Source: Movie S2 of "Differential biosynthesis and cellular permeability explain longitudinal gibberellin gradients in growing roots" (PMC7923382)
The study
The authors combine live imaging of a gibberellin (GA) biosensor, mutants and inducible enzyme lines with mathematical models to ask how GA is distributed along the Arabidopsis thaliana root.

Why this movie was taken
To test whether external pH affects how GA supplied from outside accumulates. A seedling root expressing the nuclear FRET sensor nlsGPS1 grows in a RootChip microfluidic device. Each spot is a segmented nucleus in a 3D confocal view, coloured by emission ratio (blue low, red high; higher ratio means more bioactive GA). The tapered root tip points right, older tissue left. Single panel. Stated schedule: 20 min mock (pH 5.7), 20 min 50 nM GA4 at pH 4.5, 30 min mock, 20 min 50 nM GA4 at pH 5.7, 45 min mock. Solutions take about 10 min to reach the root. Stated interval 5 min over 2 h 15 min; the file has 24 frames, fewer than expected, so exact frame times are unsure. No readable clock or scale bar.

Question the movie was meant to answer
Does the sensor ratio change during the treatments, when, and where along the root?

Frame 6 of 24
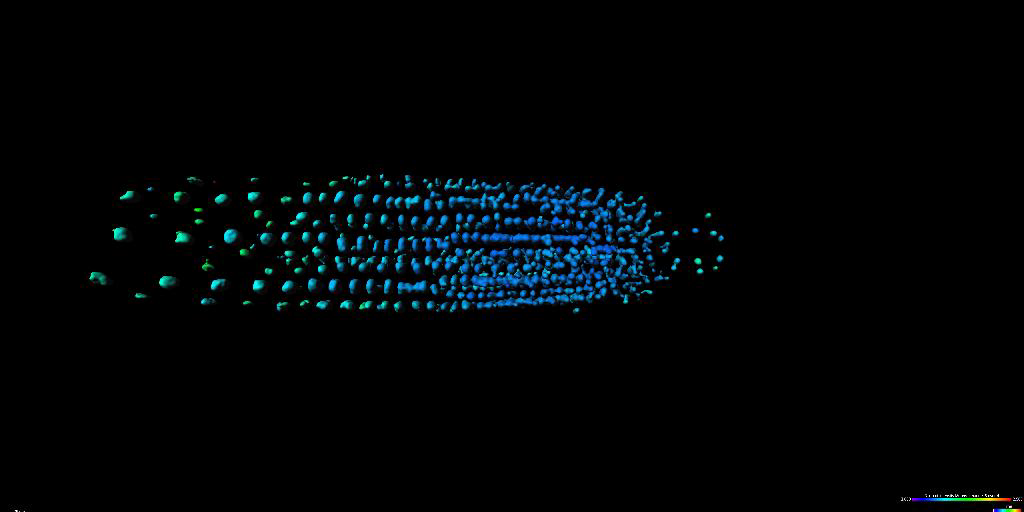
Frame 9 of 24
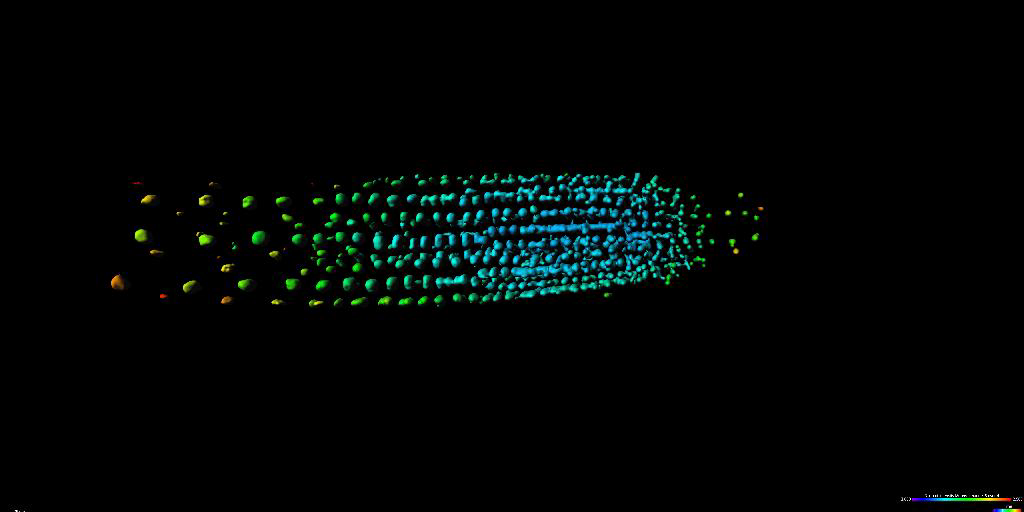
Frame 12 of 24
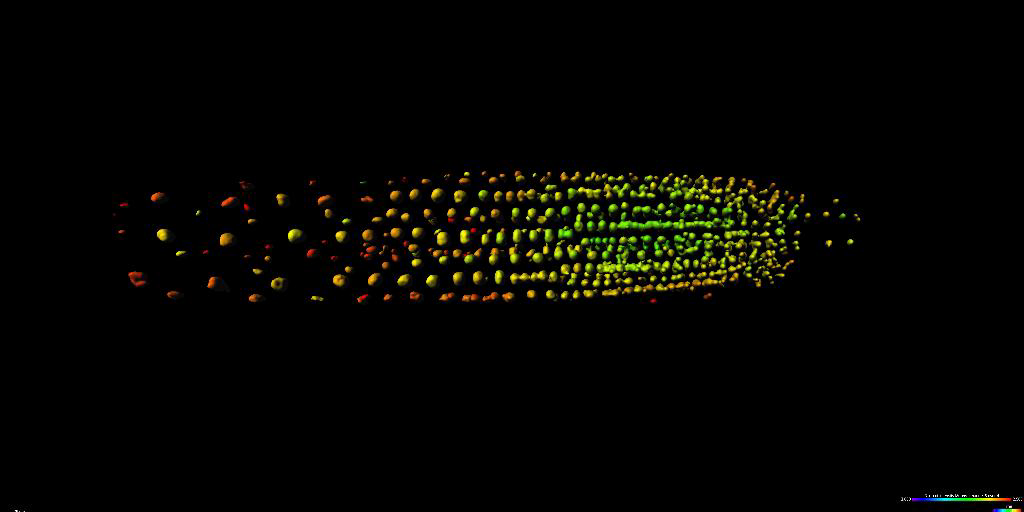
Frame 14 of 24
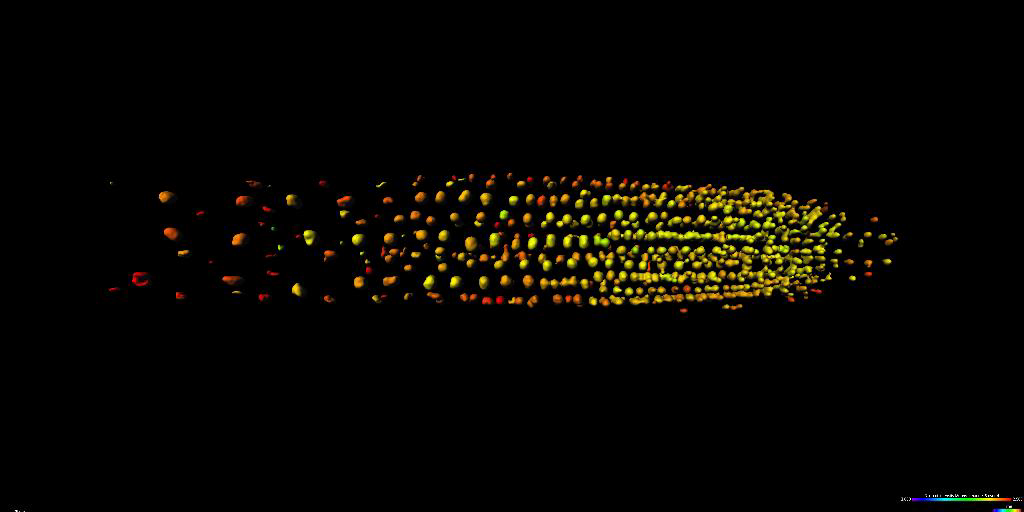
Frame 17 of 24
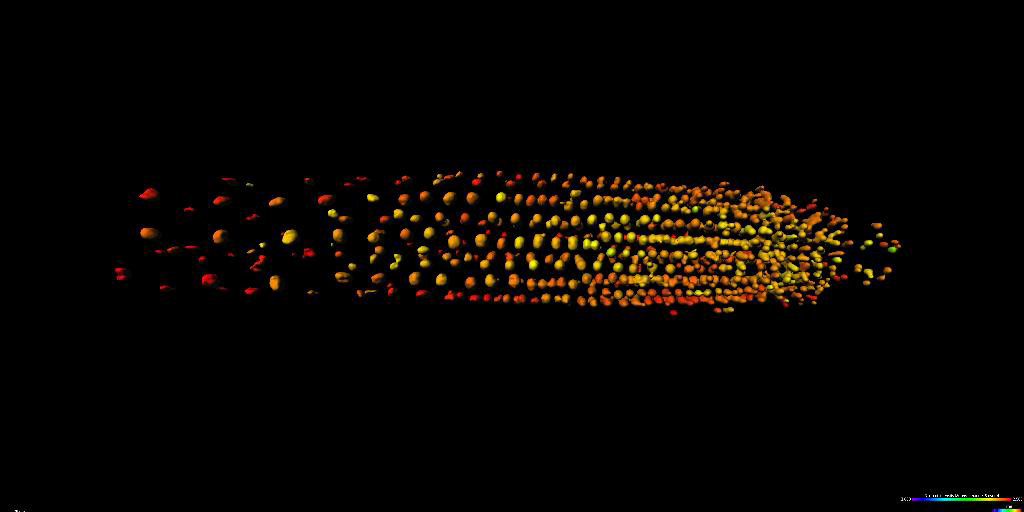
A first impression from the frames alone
An abrupt, transient elongation burst accompanies arrival of the acidic GA4 pulse, and does not recur with the later pH 5.7 pulse. Seen: internuclear spacing is nearly constant until frame 8, then files stretch by about 3-5% per frame and slow below 2% by frame 14. The second ratio rise (about frames 15-22) comes without a burst. Established: acidic walls loosen through expansins and acid growth. Inference: acid rather than GA4 drives the burst, as the study's acid-only root also bursts. The quick fading is unexplained and could reflect wall adaptation, turgor limits, proton-flux compensation or washout.

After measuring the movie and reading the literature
Acidic medium makes root tips stretch briefly
In three of three filmed Arabidopsis roots (one per movie), cells stretched lengthwise roughly six to ten times faster than before when acidic medium (pH 4.5) arrived, in two roots with added gibberellin and in one without, while neither of two gibberellin pulses at pH 5.7 produced such a burst.

Plant cells enlarge when walls yield to turgor, and acid can make walls yield. These movies were made to ask how pH affects gibberellin entry, but each nucleus is also a position marker, so they record growth.

What cannot be tested comes first. There is one root per schedule, images are projections, and wall pH, turgor and mutants are absent. The cause within the wall is therefore inference.

In S2, all five intervals from frame 8 to 13 show axial strain above 3 % (mean 5.0 %, total 27 %) with almost no change in width; none of the ten later intervals exceeds 2 %. Two-frame matching agrees with single steps, and extension is retained. The early frames argue for caution. Frames 1-2 are rendered differently and imitate a graded stretch; frames 5-6 contain a view jump. So the first reader's "constant until frame 8" is wrong in raw pixels; the four clean intervals give about 0.8 % after correction. That baseline fits the paper's own growth rates, about 1 % per five minutes in the elongation zone and 0.2 % in the meristem.

The other movies are the controls. In S1, gibberellin at pH 5.7 raised the ratio in a low-gibberellin root while strain stayed at 0.42 %. In the same root, pH 4.5 medium with gibberellin gave 4.0 % in five of five intervals; none of the other 24 exceeded 2 %. In S3, acid without gibberellin raised strain from 0.57 to 5.3 %. So three of three acid arrivals were followed by a burst, and none of two pH 5.7 gibberellin pulses, though the S2 one met an already loaded root. Some single intervals misbehave: S1 21->22 and S3 11->14 have aberrant tip strain, probably from repositioning or bending.

Short pulses end near the expected washout. Under an hour of acid in S3, strain fell from a peak near 7-8 % to about 1.6 %, still nearly three times baseline; a tracked cohort slowed less, to 2-4 %. Washout and decline during acid both seem to contribute; adaptation and mechanical limits are unseparated.

The paper's Fig. 4 and the supplementary passages and figures I opened plot no growth during acid. Fast, reversible control of root growth by external pH is already published (PMC13384898). What remains is a zone-resolved acid step and its decay, in three roots: well supported, but familiar biology.

By-product, one root: during acid, tracked nuclei change colour little despite stretching up to 1.6-fold in well-sampled zones, so fixed-distance profiles mix displacement with hormone change.

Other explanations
1. View change, tilt, bending, zoom (about 6 % as main cause). It does explain S2 pairs 1->2, 2->3 and 5->6, and pair 1->2 shows that a zone gradient alone is not proof. Against it for the burst: 5 successive intervals, consistent two-frame matches, transverse near 0, retained extension, and coincidence with acid in 3 of 3 roots. Out-of-plane bending is untestable in projections and probably affects S3 11->14 and S1 18->19, 21->22.
2. GA4-driven growth (about 2 %): 0 of 2 pH 5.7 pulses burst; S3 bursts without GA4 (n=1). The S2 pH 5.7 pulse is a weak test, since the root was already GA-loaded; S1 is the informative one. Any GA4 effect on size is untestable.
3. Flow, pressure or osmotic change at the switch (about 6 %): pH 5.7 and return switches gave no burst, but the acid medium's ions and osmolarity were not found in the passages read.
4. Missing frames inflating S2: could double single rates; cannot explain S1 (30 frames) or S3 (20 frames).
5. Fading: washout versus adaptation, turgor limit, proton-flux compensation; washout supported by S1/S2, extra decline by S3; the rest unseparated.

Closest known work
PMC13384898 (opened by passages; Nat Plants 2026) is nearest: Arabidopsis roots in a microfluidic chip switched pH 5.5 -> 7 -> 5.5; wall pH and root growth rate follow reversibly, and it states earlier work showed external pH changes root elongation rate. Same: fast reversible external-pH control of root growth, strain maps. Left as new here: a step down to pH 4.5, its size by zone, and decline during continued acid, in three roots.
PMC10414970 (opened by passages): fusicoccin acidifies root surface and stimulates growth; no acid-medium pulse found.
PMC12290282 (opened by passages): acid growth in roots debated, static pH and cell length.
PMC12684920, PMC12318176 (opened by passages): later root GA papers; no rapid acid response found.
PMC2789103 (abstract only): acid-induced wall creep.
Barbez 2017 PMC5474774 could not be opened. From memory, untested leads: 1970s maize reports of transient acid-stimulated root elongation, so even the decay may be old.

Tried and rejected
Tip position as growth measure: view moves. Raw pre-burst spacing as baseline: frames 1-2 are rendered differently and 5->6 is a view step. Zone gradient alone as proof against view change: dropped, since pair 1->2 imitates it. "Ten times faster" for all roots: narrowed, S2 is about 6-7x. First script crashed. First registration of S1 18->19 and 21->22 failed (73, 78 matches); repeated with rotation (297, 316; inliers only 38 and 58 of 110), so those two are less certain. Direct matches 3->8 style across 5->6 (4->8 tip 6.9 %, elsewhere -0.5, -1.7 %) are contaminated by the view step. GA dilution in S3: not supported by tracks.

